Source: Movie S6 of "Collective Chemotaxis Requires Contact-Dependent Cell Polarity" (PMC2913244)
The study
The authors dissect cranial neural crest (NC) explants from Xenopus embryos, culture them on fibronectin, and test how the chemokine Sdf1, its receptor Cxcr4 and contacts between cells affect migration.

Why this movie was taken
It compares cells able to respond to Sdf1 with cells whose response is blocked, kept apart or combined. Control NC cells have red nuclei (nuclear RFP). Cells expressing dnCxcr4, a dominant-negative receptor with a point mutation that prevents its activation, have green membranes (membrane GFP). In this fixed-bead assay, an Sdf1-soaked heparin-acrylic bead is held in silicone grease; the label "Sdf1" at the bottom of each panel marks the side of the source. Left panel: separate control and dnCxcr4 explants. Right panel ("Mix"): both cell types mixed together. Some cell groups may be numbered during the movie. One picture every 5 min; no clock or scale bar is visible in the first and last frames.

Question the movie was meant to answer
How does each cell type move relative to the Sdf1 source when separate and when mixed, and does contact between the two types make any difference?

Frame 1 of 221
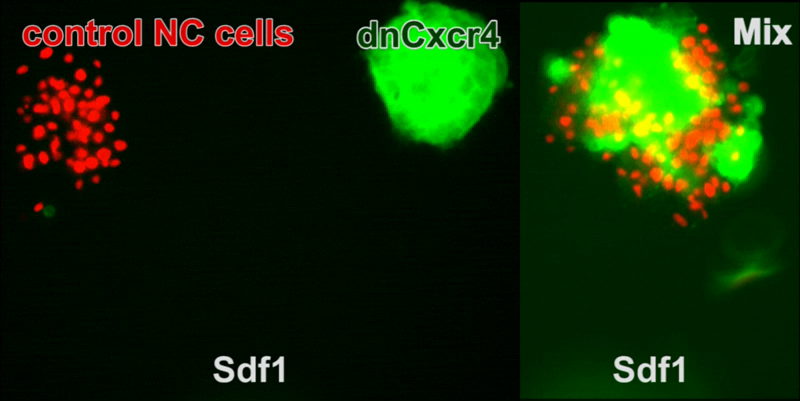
Cranial neural crest cells are migratory cells that leave the dorsal neural tube and travel in streams, crawling on fibronectin while repeatedly touching one another. Sdf1 is a secreted chemokine, and its G-protein-coupled receptor Cxcr4 is known from other systems to bias Rac- and actin-driven protrusion toward the source. Contacts also polarise these cells: in contact inhibition of locomotion, protrusions collapse where cells touch, leaving the free edge active. The experiment asks whether each cell must sense Sdf1 itself, or whether cells with blocked receptors can be guided by responsive neighbours.

At the start, both separate explants lie well away from the Sdf1 source. The control nuclei are already spaced apart, with one ahead of the group on the Sdf1 side, so the sheet has probably begun to spread; nuclear RFP does not show its protrusions. The dnCxcr4 explant is a compact, rounded mass with a smooth border. That could reflect weaker spreading or simply a less advanced explant, and one frame cannot show direction.

In the mix, the dnCxcr4 cells remain in clumps rather than evenly interspersed, with control cells around them and making up most of the edge facing Sdf1. Overlapping signals here probably mean stacked cells, so the two types are likely already touching.

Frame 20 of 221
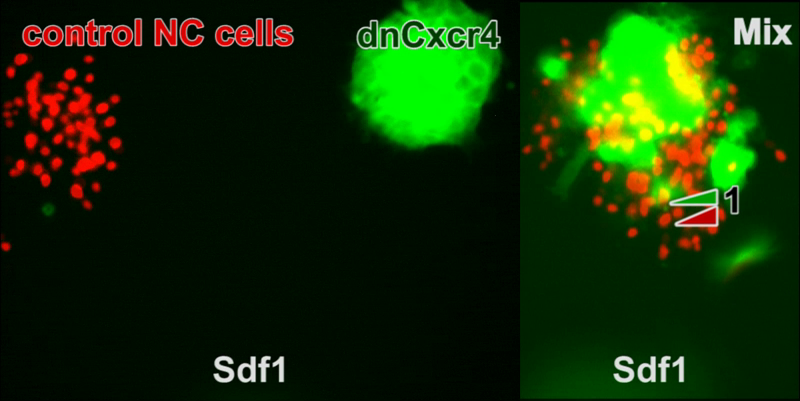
Over these roughly 20 minutes the mixed explant begins to extend toward Sdf1, with control cells at the front. Their leading nuclei advance steadily, and in marked pair 1 a small dnCxcr4 patch moves the same way just behind a control cell. Contact-based guidance could produce this, but so could passive towing or general spreading. Most dnCxcr4 cells remain in the main clump, though one extends a long process from its flank, so blocking the receptor has not abolished protrusion.

Control cells also scatter sideways in the mix, as expected if contact inhibition drives dispersal while Sdf1 adds a bias. The separate control explant loosens with only a modest advance of its near edge; its lone leading cell travels toward the source but also sideways.

The separate dnCxcr4 explant stays cohesive and shifts sideways toward the control explant, gaining almost no ground toward Sdf1. These cells can therefore move, which fits lost directional sensing better than paralysis, although the interval is short.

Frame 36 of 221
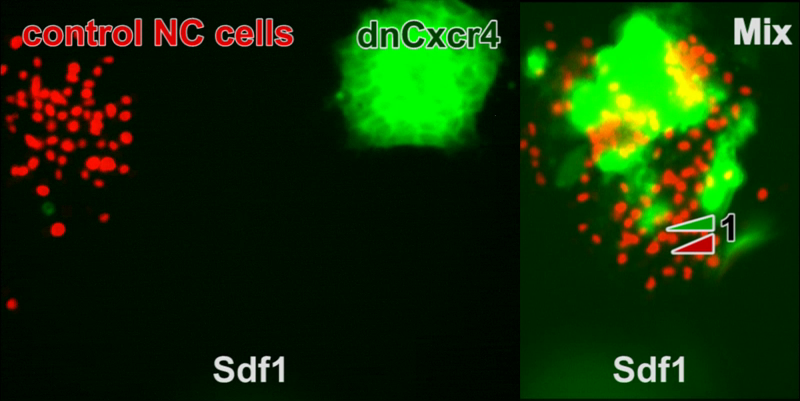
The mixed explant's Sdf1-facing front keeps advancing, and more dnCxcr4 cells now join it. Control nuclei spread apart in front of the stationary main clump, and small dnCxcr4 groups appear in the space between the clump and the leaders. Pair 1 moves toward Sdf1 with its spacing kept, and the flank dnCxcr4 clump, apparently with control cells against it, stretches the same way. Contact with control cells probably polarises the blocked cells, but adhesion and pulling could give the same result.

In the separate control explant, a few cells break from the near edge toward Sdf1 and the lone leader travels furthest, while most cells spread with little net advance. Individual chemotaxis therefore looks weak so far.

The separate dnCxcr4 explant flattens: cell outlines become visible, its border turns angular and its sides widen. Its straight Sdf1-facing edge does not advance, so the cells adhere and spread without directed migration. The flank process noted earlier shortens and broadens in place, so it was not sustained migration.

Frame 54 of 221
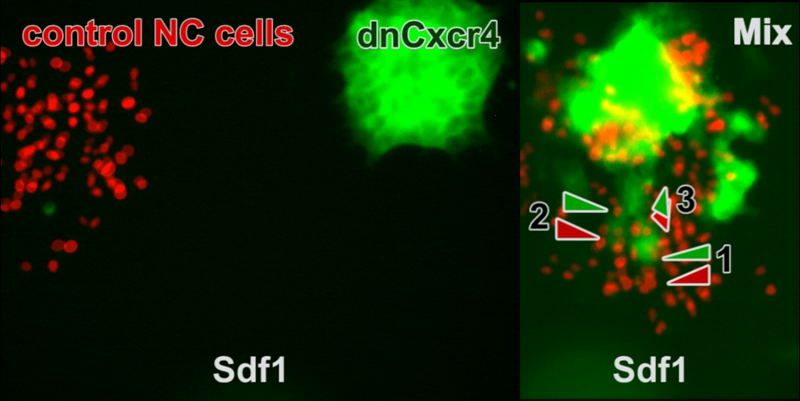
The mixed cells now behave as a directed stream, and blocked cells are pulled out of the clump into it. Control nuclei at the front keep gaining ground toward Sdf1. Behind them, dnCxcr4 cells form a thin column leading back to the main clump, and pair 1 and newly marked pairs 2 and 3 move the same way at a steady pace. Contact probably helps orient these blocked cells, though adhesive towing remains possible. The flank clump broadens with little advance, weakening the earlier suggestion that it was being guided. A flat dnCxcr4 cell apart from the stream also barely moves.

Separate control cells disperse sideways and only modestly toward Sdf1. Their lone leader reverses toward the explant, so isolation from neighbours probably makes its direction unstable; one cell is weak evidence.

The separate dnCxcr4 explant remains cohesive. Its Sdf1-facing edge becomes an arch between protruding corners, suggesting a contractile actin edge anchored at adhesive points rather than a migrating front.

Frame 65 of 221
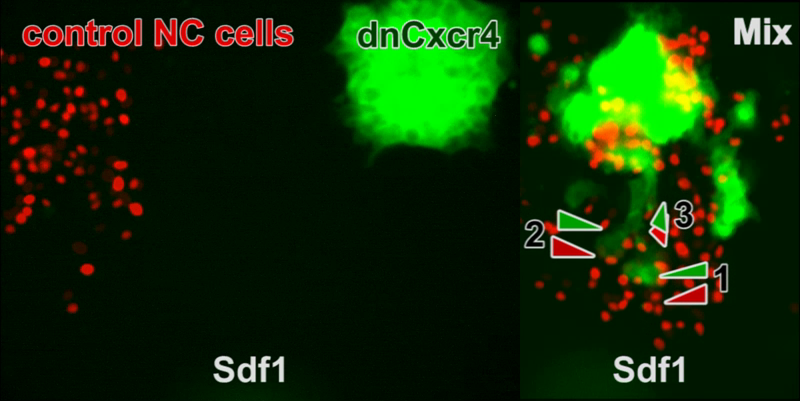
The mixed stream keeps carrying blocked cells toward Sdf1. Pairs 1, 2 and 3 advance together, with control nuclei still ahead. The blocked cell of pair 2 moves off the foot of the dnCxcr4 column as a separate dim cell, while the marker for pair 3's blocked cell rides along the column itself. That column narrows into a thin strand still reaching the stationary main clump, as if cells are stretched between moving and anchored neighbours, which favours adhesion and traction contributing alongside any contact-induced polarity. The background drops between two pictures here, so part of the narrowing of dim cells may be imaging. The flat dnCxcr4 cell beside the stream changes outline but barely moves.

The flank dnCxcr4 clump lengthens, its tip extending toward Sdf1 while a fragment is left behind. Control cells lie along its side, so guidance is possible, but lengthening of a clump is not yet travel.

Two leading control cells in the separate explant advance markedly toward Sdf1, so the earlier reversal was temporary and well-spaced cells can probably still sense the chemokine. The rest keep dispersing, with little group advance.

The separate dnCxcr4 explant holds its concave edge and gains no ground, so its cells make no directed advance without responsive partners.

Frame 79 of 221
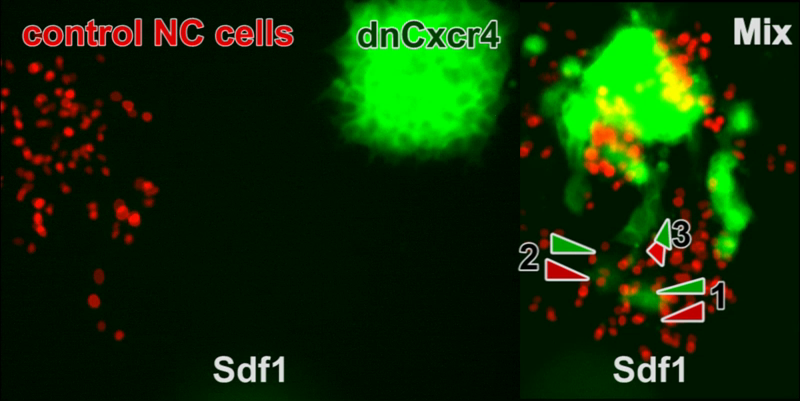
The trailing blocked cells now pull away from their anchored neighbours and follow the stream. Pairs 1, 2 and 3 keep advancing toward Sdf1. Behind them, the rear of the dnCxcr4 strand, which includes the marked side of pair 3, fades and nearly separates from the main clump while its front widens into a fan. The fan could be active spreading of freed cells, or relaxation once traction from neighbours ahead breaks the rear adhesions; its shape alone does not tell them apart. Control cells crowd closer to the source, leaving sparser ground behind. The flank clump also extends toward Sdf1 with its tip pinching into a small lobe, while the flat cell beside the stream narrows but hardly travels.

In the separate control explant, a short file of spaced cells moves toward Sdf1, but the main group still lags.

The separate dnCxcr4 explant loses its arched edge, replaced by a fringe of short protrusions. The border fills out slightly but no cells leave, so protrusive activity persists without sustained directed migration.

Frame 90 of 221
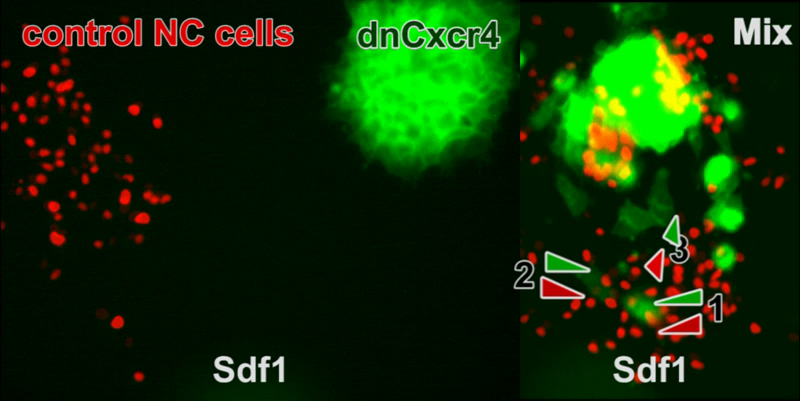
Blocked cells stop when responsive partners leave them, the clearest hint so far that contact matters. The control cell of pair 3 keeps moving toward Sdf1 while its blocked partner stalls, so a gap opens between them. That blocked partner appears to be the near corner of the dnCxcr4 fan, so the stall of the pair and the stall of the fan are one event. The fan lets go of the main clump, and its angular cells then spread sideways as control nuclei move on. Without contact, its protrusions are probably no longer biased, though losing a pulling neighbour would look similar. Pairs 1 and 2 keep their spacing and advance together, if slowly.

The flank clump breaks into rounded groups with little forward travel, suggesting dnCxcr4 cells cohere more strongly to one another than to the substrate there.

In the separate control explant, two leaders near the source advance clearly and the rest disperse. The separate dnCxcr4 explant thins, revealing cell outlines, and its Sdf1-facing edge creeps forward, but no cells leave. That modest gain fits flattening and spreading, although a weak residual response cannot be excluded.

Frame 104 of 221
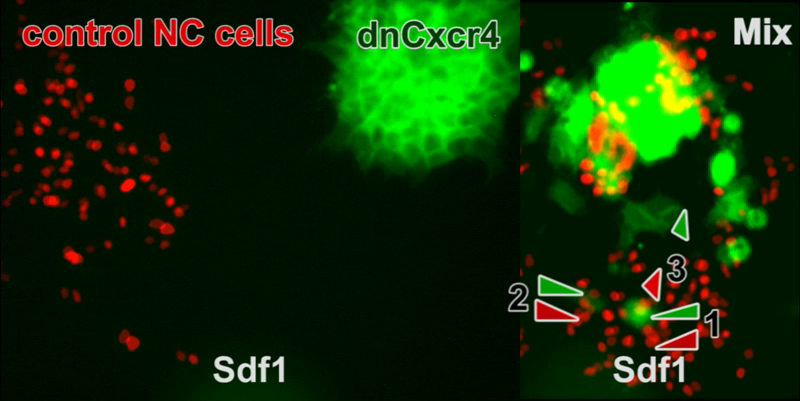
Losing contact with a responsive partner now looks decisive for pair 3: its control cell keeps moving toward Sdf1 while its blocked cell, part of the stationary fan, gains no ground and even slips slightly back, so the gap widens. The fan keeps flattening in place. Pairs 1 and 2 now differ. The dim blocked cell of pair 2 advances with its control partner, whereas pair 1's patch rounds into a compact mass and gains only about half a nuclear diameter although control nuclei surround it. Staying in contact therefore does not guarantee steady travel, and contact-induced polarity and adhesive towing both still fit. The flank clump, despite some neighbouring control nuclei, sheds a rounded cell sideways without advancing, so proximity alone is not enough.

In the separate control explant, a leader crosses toward the bead, and the near edge advances diagonally toward it, so some movement I called sideways was partly chemotactic.

The separate dnCxcr4 explant extends pointed corner protrusions and thins further, but its Sdf1-facing edge stops creeping, weakening the idea of a residual response.

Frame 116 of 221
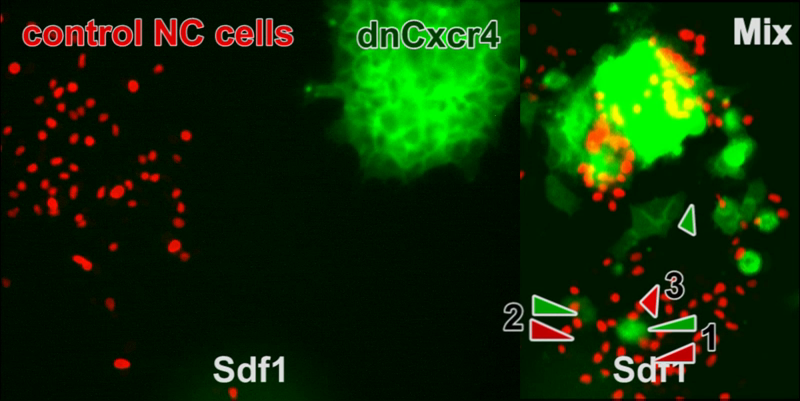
Responsive cells keep carrying a few blocked partners toward Sdf1, while partnerless blocked cells stay behind. The dnCxcr4 cells of pairs 1 and 2 advance with their control partners, pair 1's patch by about two nuclear diameters after its near-stop. In pair 1 a control nucleus that overlapped the patch separates from it, yet the patch keeps moving among other control nuclei, so guidance or traction is probably shared across changing contacts rather than tied to one partner. Pair 3 separates further: its control cell advances, while the fan holding its blocked cell only tapers toward the stream and its body stays put, so protrusion alone does not produce travel. In the flank group, one rounded blocked cell with control nuclei against it shifts toward the source and sideways, while another retreats.

A separate control leader reaches the bead's edge and another closes in, supporting individual chemotaxis, though most cells still lag.

The separate dnCxcr4 explant sends a thin process sideways, away from the Sdf1 direction, and its near edge gains only slightly, consistent with unbiased protrusion and spreading.

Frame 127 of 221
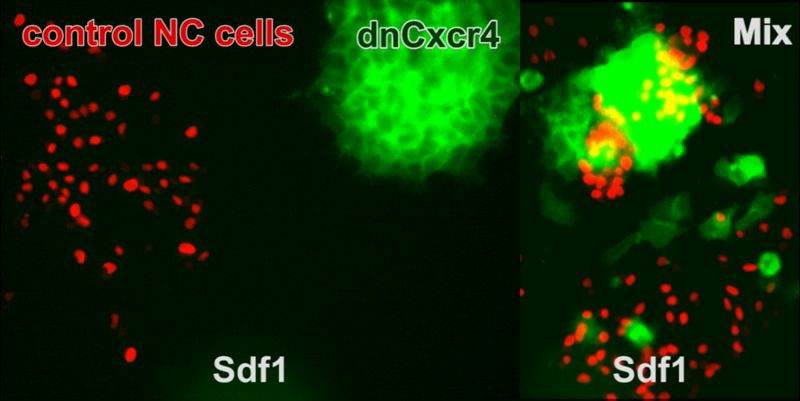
Guidance of the blocked cells now looks uneven. In pair 2 the dnCxcr4 cell still advances with its control partner, while pair 1's patch stays almost in place as its marked partner edges ahead. Neighbouring control nuclei still touch the patch, so contact does not guarantee travel. Perhaps the bias weakens near the source, or the crowd there leaves little free space. Pair 3 stays widely separated: its control cell gains slightly, while its blocked cell in the fan gains none. The fan's long process still points toward the stream and is now pinched where it joins the body, so it may be a separate cell pulling away. In the flank group, rounded cells flatten and elongate, and one moves sideways, so spreading resumes without a clear heading.

In the separate control explant, the leader at the bead leaves the field while the next slips slightly back, showing that chemotaxis is noisy; the main group mostly rearranges.

The separate dnCxcr4 explant widens sideways and flattens further, and its thin process becomes fainter. Its Sdf1-facing edge holds, again fitting spreading without direction.

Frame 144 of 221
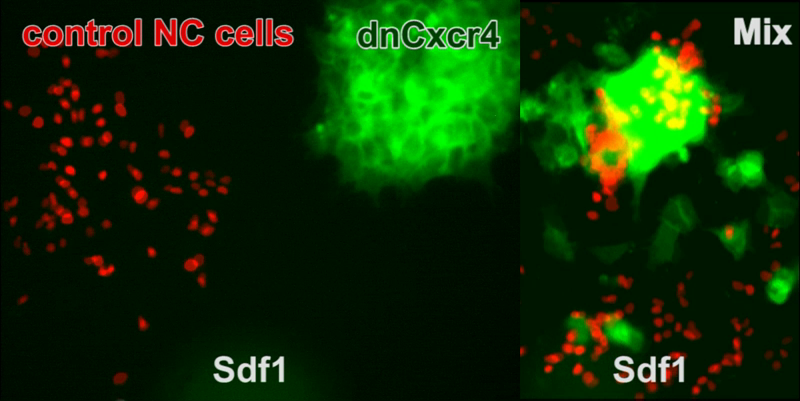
Responsive cells are still leaving the main mixed clump. Control nuclei that had bunched on its Sdf1-facing side now file out toward the source, as expected when crowding and Sdf1 both favour outward protrusion. Beside this file the otherwise stationary dnCxcr4 mass gradually sends out a tapered process the same way, possibly polarised or pulled by neighbours. The fan's long side process resolves into a separate blocked cell joined to it by a thread, and the fan itself elongates toward Sdf1 with little movement of its rear.

The flat dnCxcr4 cell that had sat beside the stream now travels about three nuclear diameters toward the source, with the nearest control nucleus some three to four nuclear diameters from its edge. A second flat blocked cell, with a control nucleus over it, gains only about one. Contact therefore is not strictly required for movement; random motility or residual signalling could explain it, and an unseen control-cell process remains possible because only control nuclei are labelled. Blocked patches near the source mostly shift or stay in place among control cells.

Separate control cells disperse further and their leader resumes its advance, so the earlier backward slip was temporary. The separate dnCxcr4 explant grows pointed edge protrusions and gains slightly on the near side, but sheds no cells.

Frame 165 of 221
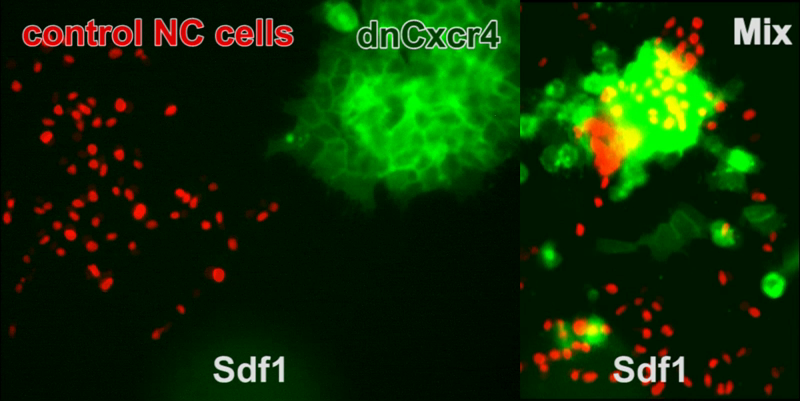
Blocked cells without a responsive partner stay active but do not hold a heading. The fan first stretches toward Sdf1, then swings sideways, rejoins the cell that had pulled out along a thread, and broadens again with almost no net advance, so its elongation toward the source was probably a passing protrusion. The flat cell that had been travelling alone rounds up and slows. Along the flank of the main clump away from the stream, a sheet of dnCxcr4 cells breaks into loose, rounded cells, as if losing its grip on fibronectin or dying; the movie does not say which. The clump's tapered process also retracts, and a blunt lobe of dnCxcr4 cells then bulges Sdf1-ward beside the bunched control cells, perhaps polarised by them. The cell with a control nucleus over it rounds up and stops; cells also round up to divide, so this says little about contact. Near the source the bright patch rounds up and shifts sideways into the control cells.

Spaced control nuclei keep leaving the clump toward Sdf1. Among the separate controls, two cells follow one another toward the bead while others still disperse sideways.

The separate dnCxcr4 explant flattens and spreads most toward the control side, gaining only modestly toward Sdf1. A rounded mass becomes distinct at its far edge, suggesting slight loosening there.

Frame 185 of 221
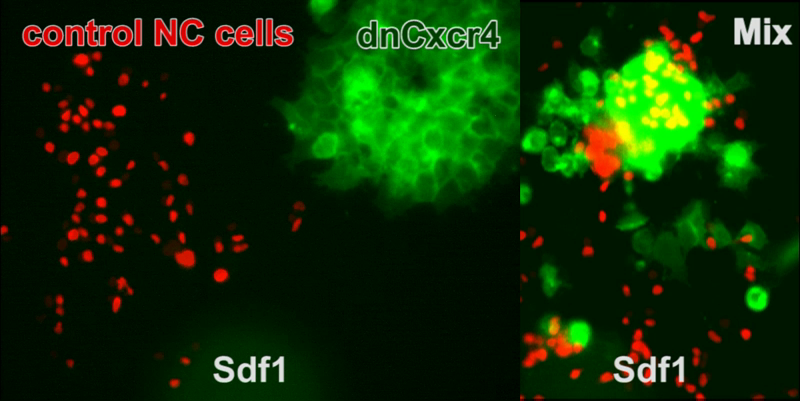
A blocked cell now leaves the main mixed clump toward Sdf1. The dnCxcr4 lobe beside the bunched control cells elongates, its front opens into a broad lamella, and its rear thins to a strand with a control nucleus at its base. A wide leading edge suggests active crawling rather than pure towing; contact behind may polarise it toward free space, though whether it will keep that heading is not yet clear.

The rounded dnCxcr4 cell divides into two, which then flatten. The control nucleus over it stays single, so it belongs to a neighbour, and a second control cell comes to lie against one daughter. The daughters join the former fan in a band threaded by control nuclei; the band retracts its sideways process but travels little. The formerly solitary flat cell re-spreads and gains another two to three nuclear diameters toward the source, now with a control nucleus close to its edge. Near the source, the bright patch stays beside control cells.

Separate controls elongate as a group toward Sdf1, with two leaders advancing clearly.

The separate dnCxcr4 explant extends and retracts pointed processes, and one edge cell rounds up. Its near edge gains about one nuclear diameter, no more than its spread toward the controls.

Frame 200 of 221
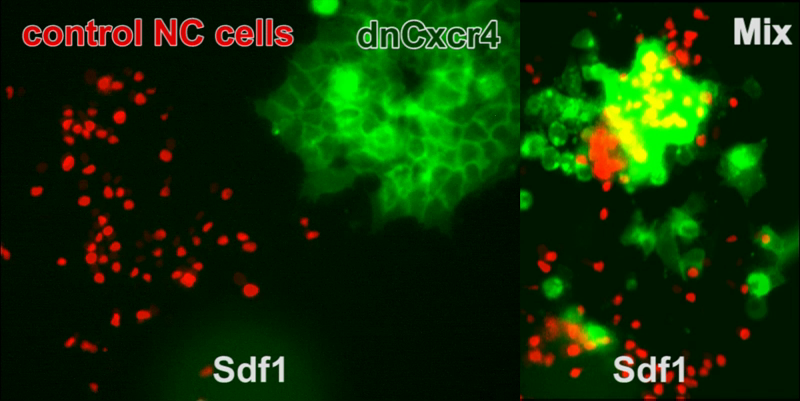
Contact still seems to count for some blocked cells. The dnCxcr4 cell at the edge of the former band, with a control nucleus against it, elongates and travels with that nucleus, partly toward Sdf1 and partly back along the band. Shared motion fits either contact-induced polarity or towing. The cell that had left the main clump loses its strand and broad lamella, then joins other dnCxcr4 cells and becomes star-shaped with little further advance, so it did not sustain its heading away from the clump. The bright patch near the source flattens sideways among control cells.

The separate control explant now moves as a population: its rear nuclei shift toward Sdf1 along with its front, so collective chemotaxis is clearer than the early scattering suggested.

The separate dnCxcr4 explant thins into a sheet. Its rounded edge cell re-spreads, and irregular lobes push outward, toward the controls and toward Sdf1. No cell leaves, so spreading explains this gain best, although slight residual sensing remains possible.

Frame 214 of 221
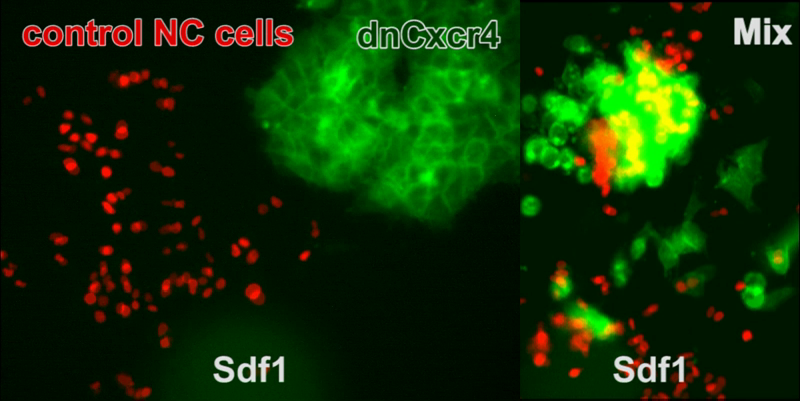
A blocked cell with a responsive neighbour breaks out of its band. The dnCxcr4 cell at the band's edge, a control nucleus still against it, detaches and moves about two nuclear diameters toward Sdf1 while the cells it leaves do not follow. Contact-induced polarity and towing would look the same here. Two small dnCxcr4 cells also separate from the star-shaped group and move obliquely toward Sdf1, one ending near control nuclei. No control nucleus touches them at departure, so random motility fits as well as guidance. The flat cell beside the clump thins in place.

The separate controls keep gaining on the source through their middle and front, while the rearmost nuclei mostly stay put, so the population stretches as it advances. Doubled nuclei here are probably blended frames, not divisions.

The separate dnCxcr4 explant withdraws its pointed processes and its border becomes smooth and rounded, losing slightly the ground it had gained. Reversible spreading, with contraction around the edge and strong cohesion, explains this better than residual sensing. The mixed clump also rounds up, while its bunched control cells narrow into a file toward Sdf1.

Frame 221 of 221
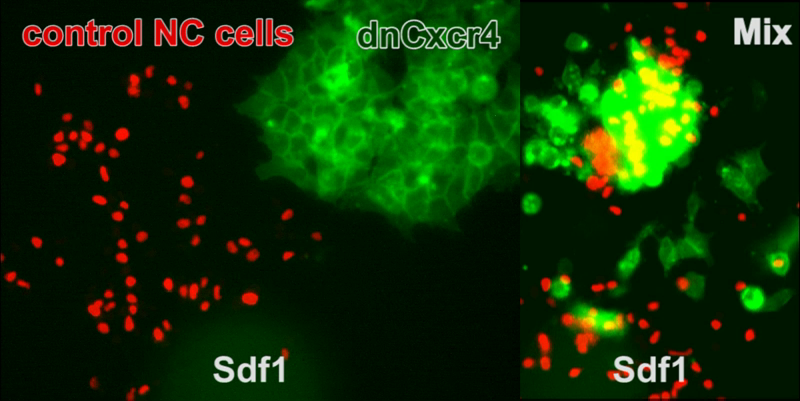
The final few minutes show no new escape of blocked cells: their protrusions cycle while responsive cells keep dispersing. The separate dnCxcr4 explant re-extends the pointed edge processes it had withdrawn, and its cell outlines sharpen, yet no cell leaves. Two of its cells look rounded, possibly entering mitosis.

In the mix, the two small dnCxcr4 cells come together as one elongated shape, still tethered by a thin process to the star-shaped group, so they have not migrated away. The detached blocked cell and its control nucleus pause together. The flat cell beside the clump stays put. The bunched control cells shorten into a rounder mass as several nuclei emerge on its Sdf1 side. Separate controls loosen at the rear and gain little near the bead.

Overall, separate controls approach Sdf1, noisily, while separate dnCxcr4 cells spread without clear chemotaxis. Mixing lets some blocked cells advance, most clearly in pairs 1 and 2 and in the cell that left its band with a control neighbour, and pair 3 stalls once separated. Against this, one flat blocked cell travelled for a time with no control nucleus near it. Contact therefore probably helps, but it is neither always sufficient nor shown to be necessary, and the movie cannot separate induced polarity from towing.

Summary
Cxcr4 gives neural crest cells a bias toward Sdf1, while contacts with neighbours help shape where they protrude. Only every fifth movie frame is a distinct picture and the rest are blends, so at 5 min per picture one frame is about 1 min and the film about 3.7 h. Separate control cells dispersed early, with single leaders approaching the source by about 1.1 h and one reaching the bead's edge by 1.9 h. By the end the median control nucleus lay roughly 13 nuclear diameters closer to it, though the rear lagged. The separate dnCxcr4 explant flattened from a compact mass into a cohesive, protrusive sheet almost three times larger in visible area. Its near edge gained about eight nuclear diameters and its control-facing border at least as much, and no cells visibly broke away.

In the mix, control cells led a stream that carried some dnCxcr4 cells by about 1.1 h. Around 1.5 h pair 3 separated: its control cell continued, while its blocked cell, part of a flattening fan, stalled and remained far behind at 1.9 h. Pairs 1 and 2 advanced with responsive neighbours until about 1.9 h, pair 1 in stops and starts, then less evenly. Late on, one blocked cell left its band with a control nucleus against it. Most other blocked cells stayed in the clump or protruded without sustained travel.

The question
The movie answers partly. When separate, control cells approach Sdf1 noisily and dnCxcr4 cells mainly spread (frames 65, 116, 221). That explant spreads at least as far toward the controls as toward the bead, so no bias is evident, but slight residual sensing remains possible. When mixed, some dnCxcr4 cells advance beside control cells (frames 20–116), pair 3 stalls after separating (frames 79–116), and a late blocked cell travels with a control neighbour (frames 186–216). Contact therefore probably makes a difference. However, the evidence rests on a few cells, nuclear RFP hides control-cell membranes, and some touching cells did not advance. One flat blocked cell moved about as fast as pair 1 with no control nucleus within about two and a half nuclear diameters (frames 126–151). Induced polarity and adhesive towing cannot be separated, nor is any effect of contact on control cells measurable here.

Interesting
1. The two cell types stay partly segregated, with control nuclei bunched beside or over a dense dnCxcr4 clump (frames 116–221). Cxcr4 activity might lower cohesion, although incomplete initial mixing could explain it. Confidence is low to moderate. Fully dissociate and reaggregate the cells without Sdf1, and measure sorting and cadherin.

2. Separate dnCxcr4 cells stay joined while controls scatter in all directions, suggesting that Cxcr4 supports dispersal or matrix adhesion as well as steering. The difference is clear, its cause uncertain; explant stage or construct effects could contribute. In other work, Xenopus clusters from earlier stages, or given extra E-cadherin, stay cohesive yet still chemotax to Sdf1 (PMC12822358), so cohesion alone would not explain lost chemotaxis. Compare stage-matched explants without Sdf1, with wild-type Cxcr4 rescue and traction measurements.

3. The flat blocked cell that travels alone toward the source (frames 126–151), then again with a control nucleus close by (frames 171–196), is the main exception to a contact rule. Chance heading, incomplete receptor block or a thin unlabelled control process could each explain it. Confidence that it moved is high, in any cause low. Label control membranes, track many isolated dnCxcr4 cells with and without Sdf1, and cut contacts by laser.

